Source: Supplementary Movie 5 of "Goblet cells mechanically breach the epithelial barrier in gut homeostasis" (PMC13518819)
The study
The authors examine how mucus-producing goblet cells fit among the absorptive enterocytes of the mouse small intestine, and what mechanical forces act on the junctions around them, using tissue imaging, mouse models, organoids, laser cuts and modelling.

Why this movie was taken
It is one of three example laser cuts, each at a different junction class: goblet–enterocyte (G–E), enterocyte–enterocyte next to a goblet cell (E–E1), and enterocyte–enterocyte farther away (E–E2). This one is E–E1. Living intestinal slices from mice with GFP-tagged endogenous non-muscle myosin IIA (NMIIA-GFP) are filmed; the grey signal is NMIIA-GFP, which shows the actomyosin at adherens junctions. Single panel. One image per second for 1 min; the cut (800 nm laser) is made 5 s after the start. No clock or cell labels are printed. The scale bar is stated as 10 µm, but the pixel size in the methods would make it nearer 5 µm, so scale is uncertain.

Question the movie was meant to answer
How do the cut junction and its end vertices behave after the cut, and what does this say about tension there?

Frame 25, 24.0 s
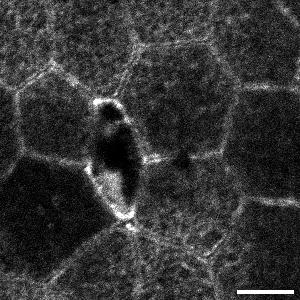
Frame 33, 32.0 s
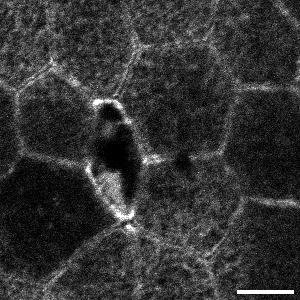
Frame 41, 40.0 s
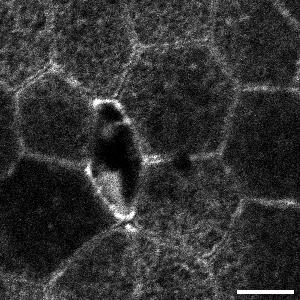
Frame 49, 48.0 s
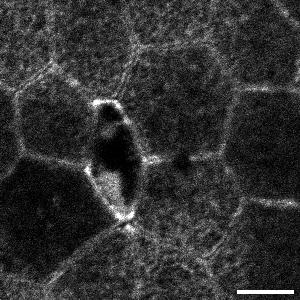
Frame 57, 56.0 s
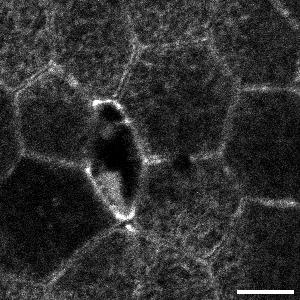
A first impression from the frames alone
A delayed, one-sided NMIIA gain on the goblet border facing the cut. Seen: this flank starts as a diffuse band and becomes a sharper, brighter NMIIA line from about 20 s, while the field fades and the opposite flank gains nothing. It is the only progressive change in the movie. Inference: the goblet border, or the enterocyte belt beside it, recruits or compacts myosin roughly 15 s after a nearby injury, with almost no recoil. That would suggest a chemical cue (calcium, Rho) or a very small strain rather than visible stretch. The main rival is slow focus drift along a slanted goblet wall, which could sharpen one flank only.

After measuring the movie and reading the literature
Goblet wall shifts and sharpens after nearby cut
In one movie, the side of a goblet cell facing a laser cut slowly moved 1.5 to 2 pixels inward and became a thinner line; the cause could be slow focus drift or a gentle push from the cut neighbours, and there is little sign of new myosin arriving.

What is missing comes first. There is no sham cut, no NMIIA z-stack and only five frames before the cut, so these data cannot say whether the cut caused the change.

The change itself is real in this one goblet cell. The border facing the cut turns from a diffuse band into a sharper line, and the opposite border does not. The peak rises about 25-30% after bleach correction, and 3-9% without it while untouched walls fade by about 12-15%.

"Gain" is mostly the wrong word. The border moves 1.5-2 px inward and narrows, its inner side brightening as its outer side dims. Integrated in a window moving with it, corrected signal rises 8-11%, against 1-7% in four comparison walls. The change involves both halves and begins near frame 3-8, so the 15 s delay fails. Selective myosin gain appears in 0 of 2 other ablation movies.

Two causes stay close. Slow focus drift along a slanted wall is favoured at about 50%. The wall starts broad, its course follows whole-field drift, and the other walls of the cut cells hardly move, averaging about 0.15 px against 0.16 px for 14 uncut walls. Against it, enterocyte texture is stable, though this test was not calibrated in depth, and a second diffuse goblet wall stays put.

Slow widening of the cut enterocytes is next, at about 40%. Cut-pair area rises in 3 of 3 ablation movies, and none of six fully visible uncut cells grows by more than 0.3%. In movie 6 it is clear: 6 of 6 cut-pair walls move outward, by about 2 px, including the goblet wall by 1 px. But in the present movie the rise comes largely from the goblet wall being explained, the upper cut cell shows none, and in movie 4 only 4 of 6 walls move outward amid registration errors of similar size. Movie 6 also shows no sharpening of the goblet wall.

The paper's text, legends and review file report vertex distance and recoil only. Its main figures could not be opened, so Fig. 3n-p was judged from its legend. The nearest result opened is in frog epithelium, where cells beside a cut can pull away perpendicular to it.

In short: a genuine pixel change, most simply a wall shifted or brought into focus. Signalled recruitment of myosin is not supported. Whether cut cells spread and press on goblet cells is worth a controlled test, chiefly because of movie 6.

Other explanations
Slow widening of the cut enterocytes that displaces the compliant goblet wall, about 40%. For: the cut-pair area rises in 3 of 3 ablation movies (+1.2, +2.7, +4.7%), the same at three flow settings, while all 6 fully visible uncut cells end at -1.8 to +0.3%; in movie 6, 6 of 6 cut-pair walls move outward (mean 1.94 px; uncut mean absolute 0.27 px, n=10). Against: in the main movie the +1.2% comes largely from the goblet wall itself, so it is not independent support; 6 of 7 walls are outward, but the others only by up to 0.42 px and one by -0.29 px; the upper cut cell alone shows about 0%. In movie 4 only 4 of 6 walls are outward, and uncut walls there move 0.46 px on average with pre-cut shifts up to 0.76 px. Edge-touching cells give flow areas of about -6 to +3%, and uncut topmid in movie 6 shrinks 1.6%.
NMIIA recruitment by calcium or Rho, about 8%. For: 0-10% residual integrated gain. Against: 0 of 2 other movies show selective gain; outer band falls as inner band rises.
Bleach correction, display or registration alone, about 2%: the raw peak and position also change.

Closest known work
PMC6424563 (opened at passages) is the nearest. Frog epithelium: after junction cuts in anillin-overexpressing cells, the two adjacent cells separate perpendicular to the junction; medial-apical cuts give local expansion. Same: ablation responses of the adjoining cells that vertex recoil misses. Differs: adhesion loss and medial-apical retraction, no goblet wall. Left as new: only the single-plane shift and narrowing of one goblet wall, cause unknown.
PMC13518819 (source, opened at passages): same movie, vertex recoil only.
PMC6893293 (search abstract only, not opened): calcium bursts cause contraction of the target cell within a minute; not a neighbour response.
PMC3629559 (search abstract only, not opened): instant calcium flash after wounding; no junctional myosin.

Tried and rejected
My first version put cut-cell widening ahead at 50% on the 3-of-3 pair-area rise. A wall-by-wall survey showed that in this movie the rise is largely the goblet wall itself and that movie 4 is noisy, so it was lowered to 40%. Watershed of single cut cells leaked through the gap, so the pair was merged. The first patch script failed and was redone; its laser-hole result is not used. Half-maximum edges failed on the left flank. The fixed-window integral (+15-18%) is inflated by wall motion. No z calibration was possible from movie 1. Eight literature searches found no matching report.

